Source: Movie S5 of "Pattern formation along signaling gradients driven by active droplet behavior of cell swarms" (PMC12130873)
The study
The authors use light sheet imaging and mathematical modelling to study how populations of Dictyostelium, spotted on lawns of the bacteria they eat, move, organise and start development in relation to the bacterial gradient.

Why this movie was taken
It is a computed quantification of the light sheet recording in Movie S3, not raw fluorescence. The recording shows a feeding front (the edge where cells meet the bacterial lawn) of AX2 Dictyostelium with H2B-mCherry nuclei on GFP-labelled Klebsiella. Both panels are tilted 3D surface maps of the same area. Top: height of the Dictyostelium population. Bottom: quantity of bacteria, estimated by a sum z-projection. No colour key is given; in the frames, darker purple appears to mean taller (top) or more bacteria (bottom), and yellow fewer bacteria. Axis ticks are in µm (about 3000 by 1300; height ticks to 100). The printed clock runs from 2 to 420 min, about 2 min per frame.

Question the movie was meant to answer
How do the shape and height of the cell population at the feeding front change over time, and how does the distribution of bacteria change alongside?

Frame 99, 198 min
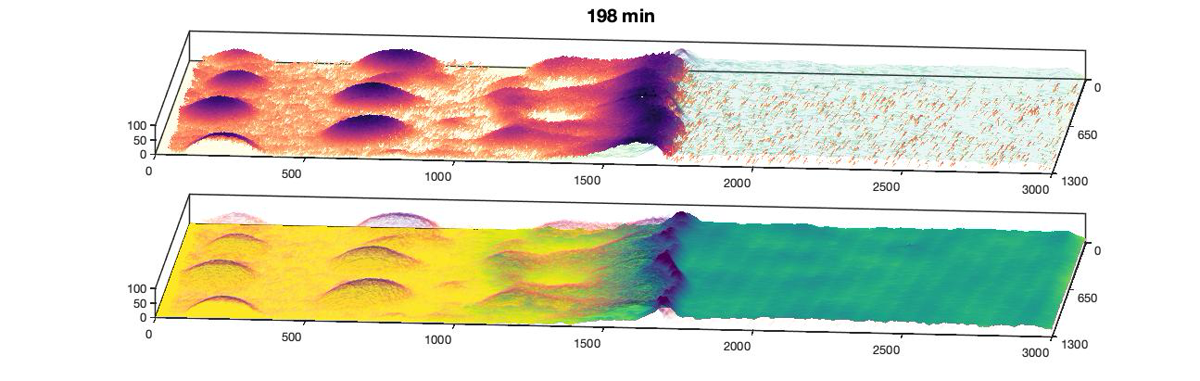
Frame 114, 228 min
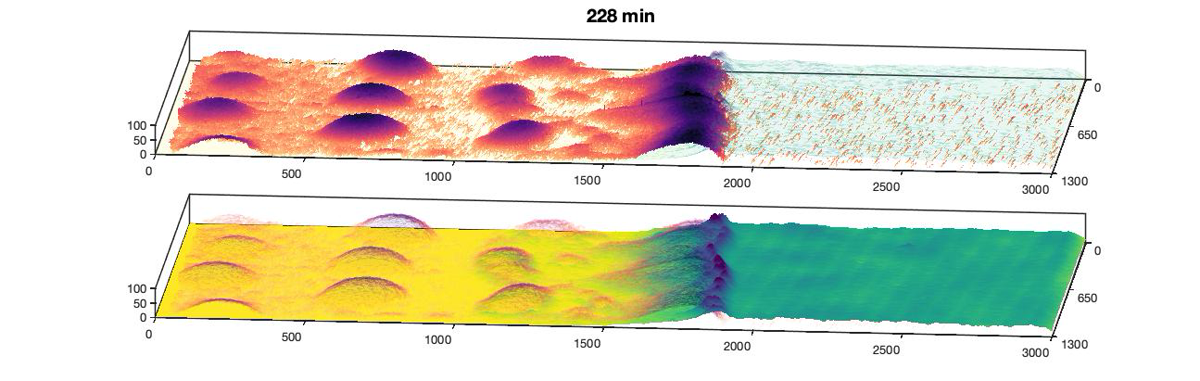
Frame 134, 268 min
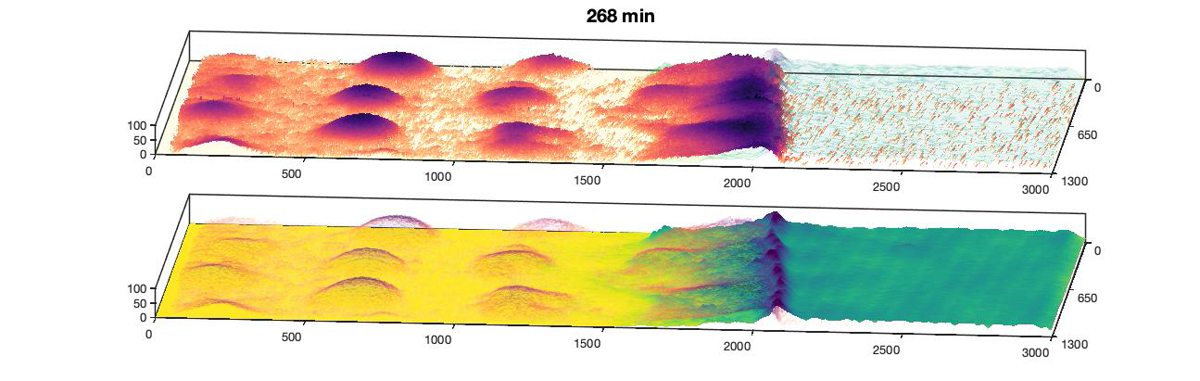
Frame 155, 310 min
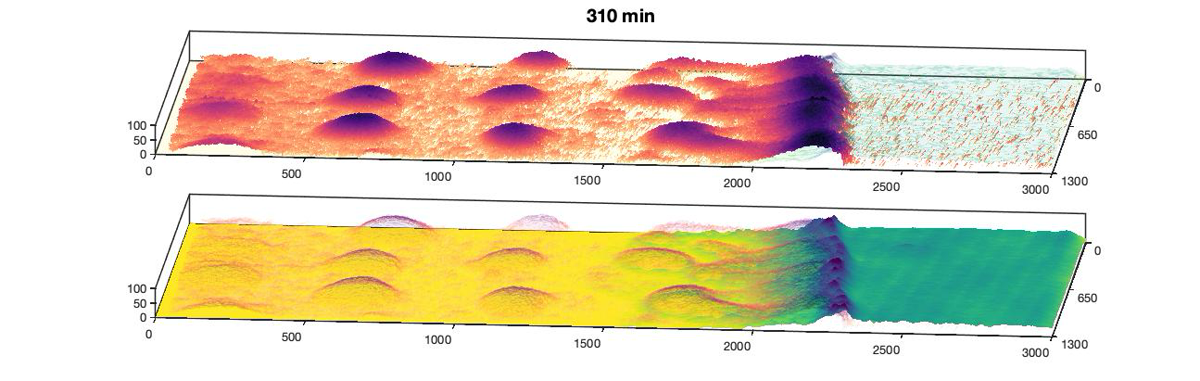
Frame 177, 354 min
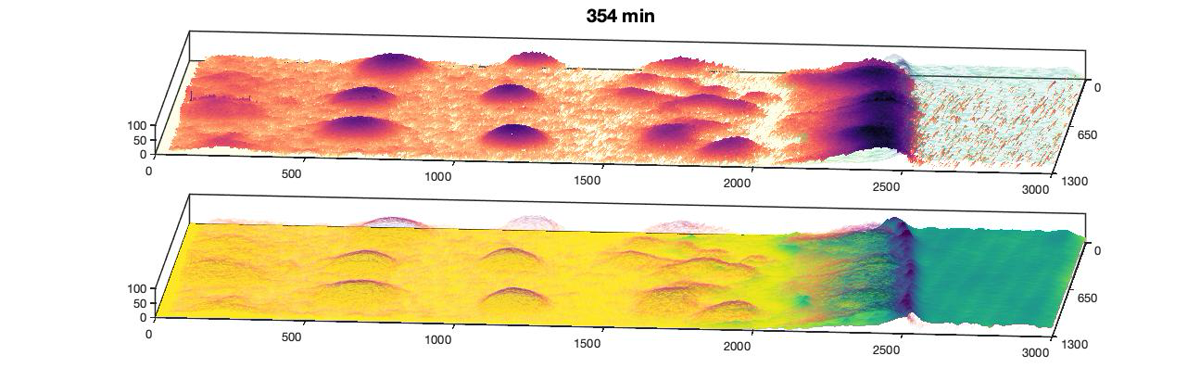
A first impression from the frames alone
A second, slower-appearing wave of thin cell cover refills the cleared ground at a roughly constant delay behind the front. Seen: ground between batches is almost bare just after shedding, then gains a thin continuous cell layer. The boundary between sparse and covered ground moves forward: rear ground is covered by about 190 min, ground near 1000 µm by about 290 min, and near 1400 µm by about 350 min. By eye the delay after the front passes is roughly 200 min or a little more. The third-batch surroundings fill while those mounds are still compact, so cells need not come from the nearest mounds. Inference: a delayed change of state, such as lost cohesion, renewed motility or dispersal as starvation proceeds, may follow the feeding front as a trailing wave. Growth, division or cells arriving from older mounds are alternatives. A drift in nuclear segmentation threshold could mimic it, though uniform drift should not produce a moving boundary.

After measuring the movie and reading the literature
Cleared ground brightens hours behind feeding front
In one recording, the ground between shed amoeba clumps gains nuclear signal roughly two to five hours after the feeding front passes, but nuclei could not be counted, so brighter cells that were already there and newly arrived cells cannot be told apart with certainty.

What could not be tested comes first: nuclei could not be counted, tracked or scored for division in these movies, and there is no independent fluorescent repeat. What follows concerns one recording.

As the amoebae eat across the lawn they shed rows of clumps. The reader saw that ground between rows is bare at first, then becomes covered, the boundary following the front. That is correct. At 3 of 3 positions in the height map, bare area falls below 20% at 222-242 min after the front passes, and the boundary moves at about front speed. In Movie S3, before height extraction, raw ground signal rises after an age of about 240 min in 3 of 3 batches old enough, at clock times of about 150, 250 and 340 min. Steady lawn signal argues against global drift.

The constancy of the delay is weaker than this suggests. A relative threshold gives delays of 121-301 min over 21 positions, shortening with position. After removing bacterial bleed-through, batches 2 and 3 already rise slowly before 240 min.

The cause is inferred. The height map comes from binarised images, so dim scattered cells can read as bare. One gain applied to early ground nearly reproduces later coverage in 4 of 4 comparisons, though a number-only model was not fitted. After about 240 min, apparent brightness per spot rises more than apparent number in 3 of 3 batches. Against this, batch 3 earlier shows number rising 1.6-fold with no brightness change, and the faintest ground rises most. In Movie S2, ground is granular soon after clearing and 2 of 2 usable windows show no large later rise, but some dark gaps near the swarm fill within hours, and reflected light does not count cells.

Spreading from clumps is probably a late contributor: the one batch 2 clump profiled gains a halo and widens late, while around one batch 3 clump the ground brightens with the clump's integrated signal unchanged.

The paper reports isolated cells left by continuous shedding, and its Fig. S3E shows rear ground brightening, without comment. SI Figs S1, S4 and S5 were not viewed. I found no paper giving the timing.

My reading, at about 50%: a real rise in nuclear signal, mainly brightening of cells already present with some increase in number, crosses a threshold and looks like refilling. A trailing rise of signal is seen; a wave of arriving cells is not shown. Counting nuclei in the deposited stacks, with a threshold scaled to nuclear brightness, would decide it.

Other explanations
(a) More isolated cells by division or by reappearance/spreading on the spot, 0.2. For: apparent number up to x1.9 late (batch 1) and x1.6 early in batch 3; low quantiles rise most. Against: brightness term is larger after 240 min in 3 of 3 batches. Division not scored. 
(b) Cells spreading out of mounds, 0.15. For: batch 1 mounds flatten by eye, and the 1 batch 2 mound profiled widens after about 330 min (42,600 to 52,600 um2) with a late halo (128 at 150-180 um vs 91 at 240-270 um at 410 min). Against: 1 batch 3 mound keeps its integrated signal while nearby ground rises, and the batch 2 ground rise is flat with distance until about 320 min; batch 2 integrated signal does not fall, but it is clipped, so this is weak. 
(c) Starvation-timed change of state such as lost cohesion or renewed motility, 0.1. For: timing lies close to the 4-6 h the paper gives for cAMP onset in dispersed cells. Against: no direct evidence; ground texture decorrelates in 2-4 min, so motion could not be followed. 
(d) Global gain or threshold drift, or an optical effect, 0.05. Against: lawn steady; onset clock times differ by about 190 min between batches 1 and 3.

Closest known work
Nearest: PMC12130873 (source, opened). Same: the data, isolated cells left by continuous shedding, eventual clump dispersal, and the rise visible in Fig. S3E. Different: no timing relative to the front and no comment on it. Next: PMC4184345 (opened, keyword passages). Same: solitary cells persist on starved lawns (up to 15% non-aggregating). Different: no front, delay or refilling. PMC5976153 (not opened, abstract only): Dictyostelium genetic tools, a lead on the reporter and not a test. PMC6478855 (not opened): cAMP waves in later development. Left as new: only the measured timing, in one recording, of the signal rise behind the front.

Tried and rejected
Local-contrast peak counts saturate near 10 per 10,000 um2, so cannot report density. Ground-texture correlation is 0.08-0.22 at lag 1 and mostly near zero by lag 3, so no tracking. Mound brightness as an internal calibration: mounds round up and saturate. Apex luminance for batch 1 was flat at 68-69, probably fixed dark axis pixels. S4 brightness: too short, and its bird's-eye panel looks partial and rescaled. Macro window A overlapped a clump and was dropped. Six literature searches found no trailing wave and no reporter brightening after starvation. Raw stacks (S-BSST1979) were out of reach.

